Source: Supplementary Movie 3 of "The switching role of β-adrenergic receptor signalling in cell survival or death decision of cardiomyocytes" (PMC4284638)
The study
The authors combine a mathematical model with experiments on cultured ventricular cardiomyocytes from adult rats to ask how the strength of beta-adrenergic stimulation (the agonist isoproterenol, ISO) relates to cell fate.

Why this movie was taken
It belongs to a live-imaging set comparing untreated cells, cells given a stressor alone, and cells given ISO before the stressor. This is the stressor-alone film: H2O2 (100 µM in the methods), without ISO. Cells sit on laminin-coated plastic at 37 °C and are filmed with an automated microscope. Single greyscale panel, apparently transmitted light; no fluorescent marker is described. The authors score cells by overall shape and sarcomeric structure. The label gives the treatment; the clock runs from 0:00 to 11:00, apparently hours:minutes. The caption says 5 h at 5 min intervals and the methods 10 min intervals; about 67 distinct frames over 11 h fits 10 min. No scale bar is shown.

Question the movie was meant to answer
What happens, if anything, to the shape and internal structure of cardiomyocytes over time in H2O2, and how much do individual cells differ?

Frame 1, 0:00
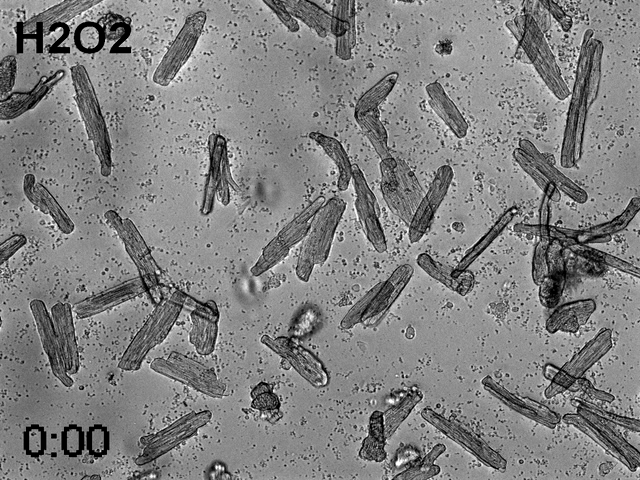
These are ventricular cardiomyocytes from adult rat heart, freed from their neighbours and lying on laminin. Each is packed with myofibrils, chains of sarcomeres lined by mitochondria that supply ATP. Normally Ca2+ released from the sarcoplasmic reticulum starts contraction; relaxation needs ATP, both to detach myosin from actin and to pump the Ca2+ away. A resting cell therefore stays long only while its energy supply, ion balance and membrane hold.

H2O2 challenges all three. In other cardiomyocyte work it oxidises Ca2+-handling proteins, promotes Na+ and Ca2+ overload and impairs mitochondria, which can end in hypercontracture, where the sarcomeres shorten irreversibly and the rod collapses into a compact, rounded mass. The film asks when that happens, if it does, and whether cells fail together or one by one.

At 0:00 most cells are still relaxed rods, with blunt or stepped ends and lengthwise lines that fit aligned myofibrils; cross-striations are hard to resolve at this scale. A few dark, crumpled cells have already contracted, probably injured during isolation, so they should not be counted as H2O2 responses. Some rods are bent, overlapping or clumped, so the cells start out unequal, and isolated straight rods will be the clearest to follow.

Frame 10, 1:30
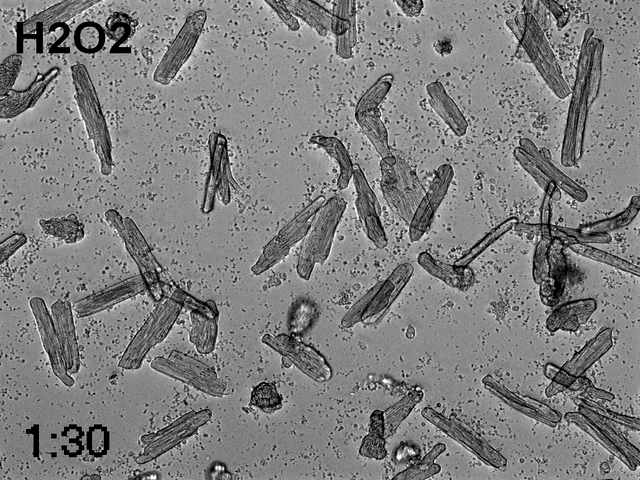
Most cardiomyocytes are still holding their energy and ion balance after 90 minutes in H2O2: nearly all the straight rods keep their length, ends and lengthwise texture. One cell has failed. The short, kinked rod near the left edge kept its length through the first hour, looked shorter and rougher at 1:20, and by 1:30 was a ragged, compact mass without visible myofibril lines.

A long delay followed by collapse within about 10 to 20 minutes suggests a threshold: the cell probably compensates until Ca2+ overload, ATP loss or both lock myosin onto actin and the sarcomeres shorten, as in hypercontracture. Shape alone cannot separate these causes or show whether the membrane has ruptured.

Right of centre, a folded cell has become more crumpled at its end, and the thin rod touching it has bent, perhaps pulled by it. Failure so far is cell by cell; a single kinked cell, possibly already injured, does not prove that H2O2 caused it.

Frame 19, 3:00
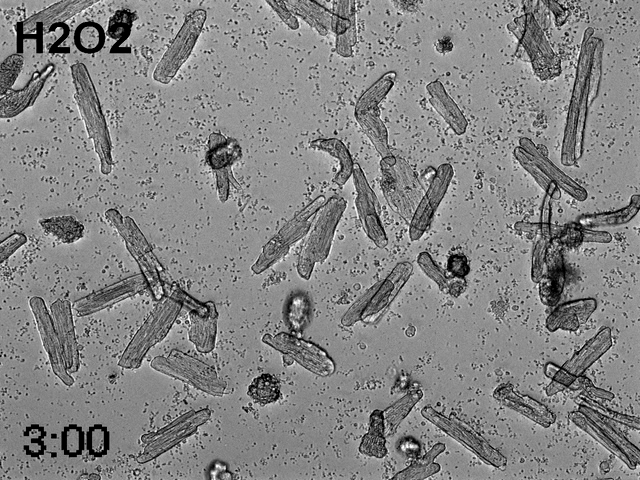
Cardiomyocytes are now failing one at a time, and previously straight rods are among them, which makes hypercontracture during H2O2 exposure more likely than leftover isolation injury alone. The thin rod beside the folded cell became a dark ball by 1:40, so its earlier bend may have been the start of its own failure rather than a pull from its neighbour. One rod of the upper-left pair balled up between 1:40 and 1:50, and a long rod in the right-hand clump did so between 2:20 and 2:30.

Two other rods only shortened. The broad upper-right rod is long at 2:00, but by 2:10 one end has drawn up into a rough, blistered cap while the rest keeps straight lengthwise lines, and it then holds that form. Its sarcomeres probably contracted in one stretch of the cell, with the remainder still relaxed or firmly anchored. A lower-right rod shortens and roughens between 2:50 and 3:00.

Cells touching the collapsed ones mostly stayed long, so failure is not simply spreading by contact. Each cell probably reaches its own Ca2+ or ATP limit, set by differing antioxidant and energy reserves. Most rods still hold.

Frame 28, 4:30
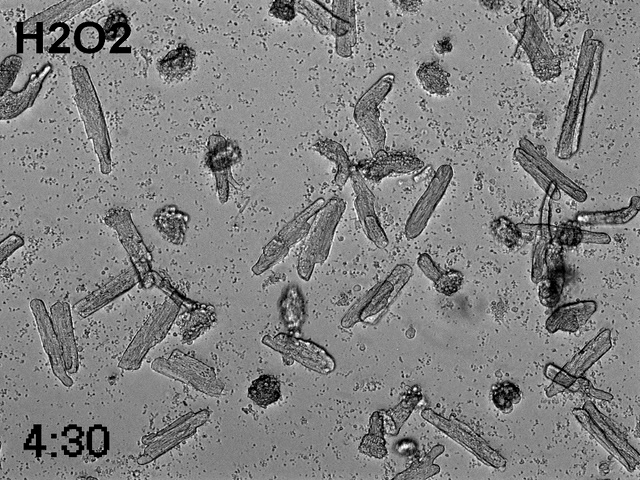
More cardiomyocytes are reaching their limit, still at separate times: at least six elongated cells collapse in this interval. The short upper-right rod shows the sequence: intact at 3:30, shortened with a pinched waist and wide ends at 3:40, a rough rounded mass by 3:50. Its ends probably stayed anchored to laminin while its sarcomeres shortened, then gave way. The lower-right rod that was shortened at 3:00 was a dark ball by 3:10, so for that cell shortening was a stage; the upper-right rod with one contracted end has stayed half-collapsed since 2:10.

The short upper-left rod balled up between 4:00 and 4:10. The broad central cell and the curved cell touching it both crumpled by 4:30, so local pulling or released contents may contribute, though shared timing could be chance. Some collapsed cells drift in or away, probably through poor adhesion, so counting dark masses would misjudge deaths here.

The rods that remain long are changing inside. In the long upper-left rod and the far-left pair the sharp lengthwise lines are giving way to a paler, grainier interior, while nearby debris stays in focus. Rows of mitochondria may be swelling or breaking up, or myofibrils losing their alignment; either way, unchanged length no longer means an unchanged cell.

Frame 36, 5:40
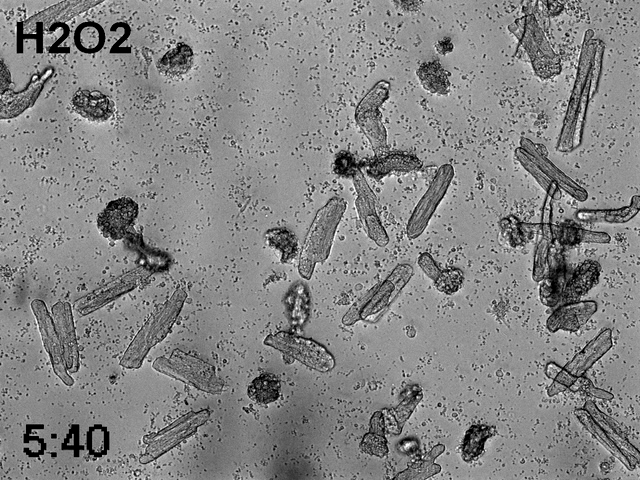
Cardiomyocyte failure comes in clusters here: three separate rods, all long at 5:10, have collapsed by 5:30, namely one of the central pair (by 5:20), the long upper-left rod and a lower-right rod. The upper-left rod is slightly short at 5:20, with one end rough and drawn in; at 5:30 it is a wedge, with a rough mass at that end and a smooth stub at the other, and it is rounded by 5:40. Contraction thus begins at one end, which lets go of the laminin first. Because these cells do not touch, contact cannot explain the shared timing; chance, a bath disturbance or similar accumulated damage could.

The upper-left and lower-right rods had already lost much of their lengthwise line pattern while keeping full length, so internal disorder came first and shortening later. The same graininess is now plain in the long far-left pair.

The curved central cell had balled up by 4:40 and the upright rod in the left group by 4:50. The collapsed central rod's partner persists, which again favours cell-specific reserves. The curved cell's companion stays crumpled but elongated, so contraction can also stall, perhaps held by adhesion.

Several collapsed cells disappear, probably detached, while many rods still hold their length.

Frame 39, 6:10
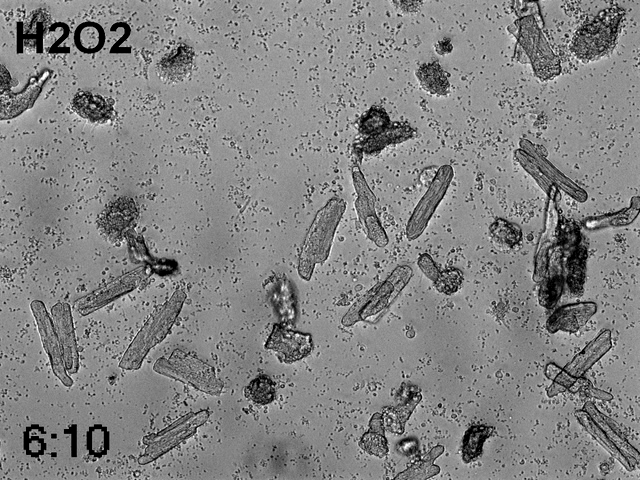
More cardiomyocytes pass their limit, and each again takes only 10 to 20 minutes from long to compact. The longest pair, at upper right, is intact at 5:40 and crumpled by 5:50, and only one rounded mass is obvious there by 6:00. The shorter slanting pair below it stays long. The broad lower-central rod is long at 5:50, slightly shorter at 6:00, then short and puckered by 6:10, its sarcomeres apparently contracting while parts of its edge still grip the laminin.

The horizontal rod in the right-hand clump is still long at 5:50 and gone at 6:00. A rough mass had already settled below it by 5:40, so that mass is another collapsed cell and cannot be taken as this rod's remains; the rod may have contracted into the clump or come away.

The bent central cell draws in slightly by 5:40 and balls up by 5:50, and its crumpled companion shifts toward it, as if hauled by a shortening cell it sticks to. That companion was therefore less firmly anchored than I suggested; it may have stalled for lack of ATP or force.

The thin rod below stays long, and the rod with one contracted end beside the collapsed long pair does not change further. Mechanical pulling thus moves neighbours without necessarily triggering their failure.

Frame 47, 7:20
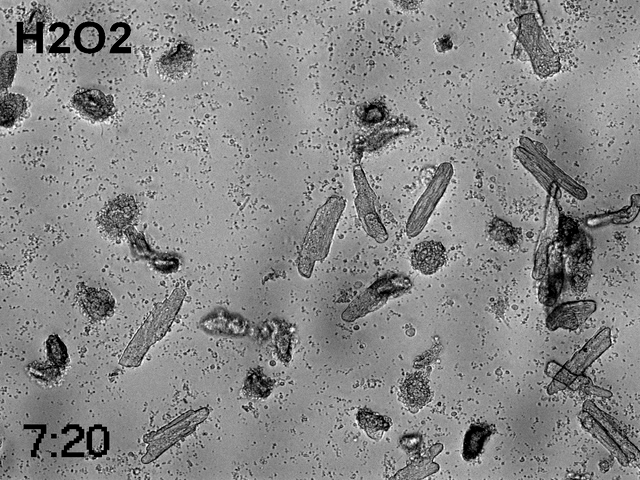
Cardiomyocytes keep crossing the limit singly and in pairs, and the left-hand group loses most of its rods. The broad rod at its lower edge is shortened by 6:30 and compact by 6:40, and the shallow-angled rod goes from long at 6:30 to a rough mass by 6:40; the steeper rod between them stays long. The two side-by-side rods at far left, grainy but still long at 6:40, have both contracted by 6:50. Their joint collapse could reflect pulling, local release of contents or chance. The straight arm of the old folded cell, which had stayed narrow beside its rough end, is drawn into a round ball by 7:00.

The overlapping central pair argues against contact being sufficient: by 6:50 one cell has crumpled onto its partner, which stays elongated through 7:20. With the same bath and direct contact, the difference probably lies in each cell's Ca2+ handling, antioxidant defences or ATP reserve.

Contraction also weakens the hold on laminin. The broad rod's remnant is gone by 6:50, as are two older masses toward the upper right by 7:10.

The three rods above the overlapping pair all stay long, but not equally well: the left and middle ones have become grainy, and only the right upright rod keeps crisp lengthwise lines, as does the upper-right pair.

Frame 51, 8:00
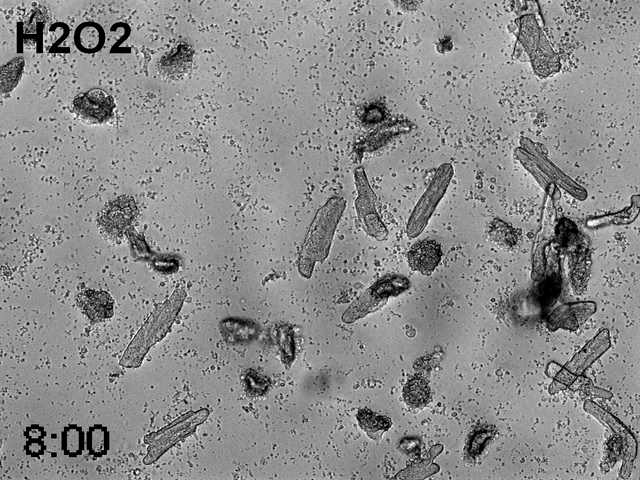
Cardiomyocyte failure slows here: I can identify one new collapse in 40 minutes. In the lower-right side-by-side pair, one rod is already shortening, with puckered, rounded ends, at 7:20 to 7:40; by 7:50 it is a rough, compact mass and its partner is bowed around it. The bend is concave toward the mass, as expected if the contracting cell pulled on a neighbour still stuck to it. The partner remains long at 8:00, so it has been bent rather than shortened by its own sarcomeres.

The rods that keep their length are in two states. The right upright rod and the upper-right pair still show crisp lengthwise lines. The left and middle upright rods, the long lower-left rod and the lower-left pair are as long as before but grainy, with much of their line pattern lost. Their internal order has probably been damaged without yet triggering contraction, so length alone overstates their health.

Cells may also have broken down much of a single H2O2 dose, though so short a lull could be chance.

Contracted cells keep losing their grip: the two dark masses at far lower left are gone by 8:00. Blurred bodies crossing the right-hand clump are probably floating cells above the focal plane, not new failures.

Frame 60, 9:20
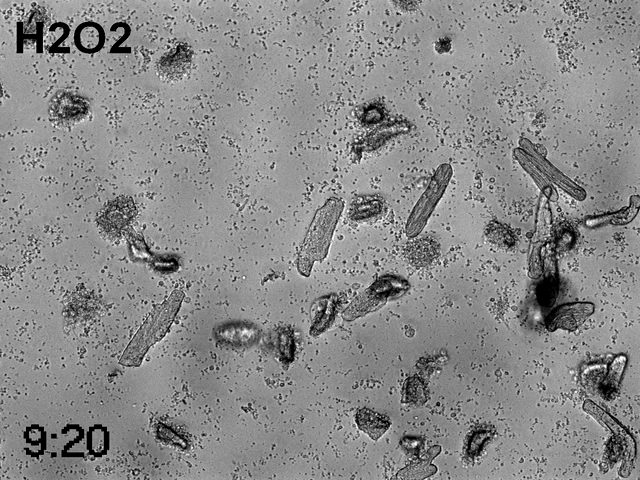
The 8:00 lull ends: cardiomyocytes resume collapsing, so it was probably chance. Even if H2O2 was being cleared, earlier damage could still push cells past their limit.

The crossing lower-right pair is long at 8:20, partly hidden by blurred floating bodies that had drifted onto it, and is a compact tangle by 8:30; some of that tangle may be the arrivals. The middle upright rod, already grainy, shortens from 8:20 and is compact by 8:40. The lower-left pair is a short wedge at 8:40 and a dark mass by 8:50. The broad upper-right rod had stood half-collapsed, one end contracted, since 2:10; it starts shortening again at 8:10, is compact by 8:50 and has gone by 9:20, probably detached. Contraction can therefore stall for about six hours in one cell, perhaps held by adhesion or a surviving relaxed stretch, and then finish in 40 minutes.

Some already contracted cells change again. The dark ball below the right upright rod turns pale and granular by 8:20 while keeping its place, and the left-hand mass becomes a loose granular patch by 8:50 to 9:00. They have probably lost membrane integrity; in rat cardiomyocytes given a venom phospholipase, membrane rupture likewise follows hypercontracture [PMC13705572], though no dye confirms it here.

The outer two upright rods, the long left rod and the upper-right side-by-side pair still hold their length.

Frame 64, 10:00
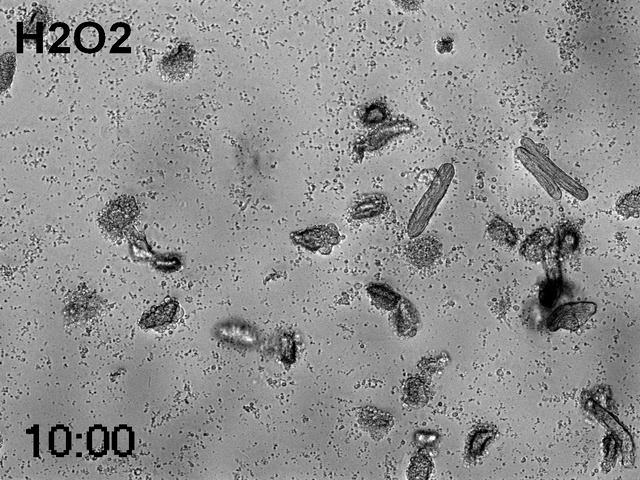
More of the long-standing cardiomyocytes reach their limit, so their reserves probably delayed failure rather than prevented it. The long left rod and left upright rod hold their length until 9:40, are shorter and rougher at 9:50, and are compact by 10:00. They fail together without touching. Both had lost much of their lengthwise line pattern hours earlier, so the final contraction ends a long internal decline rather than interrupting an intact state. The survivor of the overlapping central pair collapses by 9:40, almost three hours after its partner; a pale rod in the right-hand clump does the same, and the lumpy elongated cell at the bottom contracts by 10:00.

The angular mass at lower centre turns pale and granular by 10:00, again suggesting leakage well after contraction. Several collapsed cells vanish between 9:20 and 9:30, perhaps because bath movement dislodged poorly attached cells all at once.

The right upright rod and upper-right pair still keep their length and crisp lengthwise lines. Among the rods compared here, those with preserved internal order are the ones still long, which fits the order being a better sign of reserve than length, though three cells are few.

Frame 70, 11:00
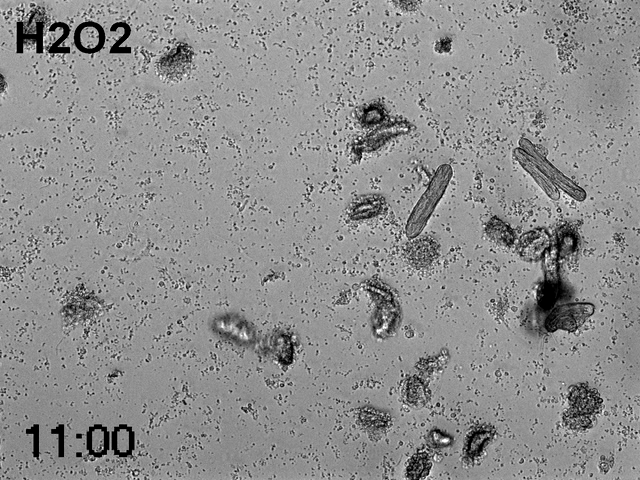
The few cardiomyocytes still intact hold out for this last hour, while already collapsed cells shrink, rearrange or come loose. The right upright rod and both rods of the upper-right pair keep their length and lengthwise texture to 11:00, so their relaxation and ion balance have probably lasted through the whole exposure. The one likely new contraction comes early: the bent, elongated cell in the lower-right tangle is replaced by a compact, two-lobed granular mass by 10:10, though detachment and rearrangement could contribute.

Attachment now decides which remains stay. The strip on the left-hand tangle swings between 10:40 and 10:50 as a dark ball drifts in; by 11:00 the ball, the tangle and two nearby masses are gone, probably swept off together by moving fluid. The granular remnant beneath the upright rod stays put.

Cells thus differ by many hours in when they fail, but detachment means the three survivors are not a reliable survival fraction.

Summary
A cardiomyocyte stays long only while its ATP supply and Ca2+ handling let myosin release actin. At 0:00 most cells are relaxed rods; a few are already contracted, probably from isolation. One kinked cell collapses by 1:30, straight rods follow before 3:00, and at least six elongated cells fail between 3:00 and 4:30. Losses continue through 7:00, slow around 7:20–8:00, then resume; two long-lasting rods collapse between 9:40 and 10:00.

Most failing cells keep their length for hours, then shorten, roughen and become compact within 10–20 minutes. They are not unchanged before that: from about 3:30 many long rods lose their lengthwise lines and turn grainy. One broad rod contracts at one end at 2:10, stalls for about six hours and finishes between 8:10 and 8:50. This fits hypercontracture at a threshold of Ca2+ overload, ATP loss or both, although neither was measured. Some contracted cells later turn pale and granular, probably leaking, and many detach. By 11:00 only the right upright rod and the shorter upper-right pair remain as clearly intact, long rods.

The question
The movie answers most of it. During H2O2 exposure most rods shorten into compact masses, and I saw none re-lengthen. Variation is large: failures run from about 1:20 to 10:10, and three rods outlast the film. The frames at 0:00, 4:30, 6:10, 9:20 and 11:00 show the progressive loss; 3:30–3:50 best shows one cell's sequence.

Internal structure fails before shape. By 7:20 the lengthwise line pattern had weakened by about 25–60% in five rods that were still long and later collapsed, but by no more than about 12% in ten rods chosen from the untreated film. Individual sarcomeres are not resolved, so the damaged part could be myofibrils or the mitochondria between them. The authors' close-up, apparently of the lower-right rod that fails by 5:30, is captioned in the same order: sarcomere disruption, then rounding.

In the untreated film most rods stay long to 11:00 although a few collapse, so most of the loss here fits H2O2 rather than culture or imaging alone; it is one field each, and the untreated field starts with more debris. Detachment prevents a reliable survival fraction, and this film cannot test ISO.

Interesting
First, loss of internal order comes hours before collapse, as in the left upright and long lower-left rods, whereas the three survivors keep crisp lines. I am confident of the sequence, less so of what is damaged. Labelling mitochondria and alpha-actinin together, with Ca2+ and ATP sensors, would show which component fails first. Blocking myosin with blebbistatin would test whether the disorder develops without shortening.

Second, touching cells can differ sharply: in the overlapping central pair, one crumples by 6:50 and the other by 9:40. Contact is therefore not sufficient, and individual reserves probably matter. Rat cardiomyocytes given a venom phospholipase also vary more than twofold in time to hypercontracture, which its authors link to unequal Ca2+ at isolation [PMC13705572]. Measuring glutathione redox state and resting Ca2+ beforehand, then comparing failure times with distance between cells, would separate reserve from local influence.

Third, contraction can be partial, and probable membrane failure is a later step. The broad upper-right rod stays half-contracted from 2:10 to 8:00, so the threshold may be local within a cell. The ball below the right upright rod turns granular by 8:20 yet stays attached, while other masses vanish. Propidium iodide with an adhesion marker would time leakage against detachment.

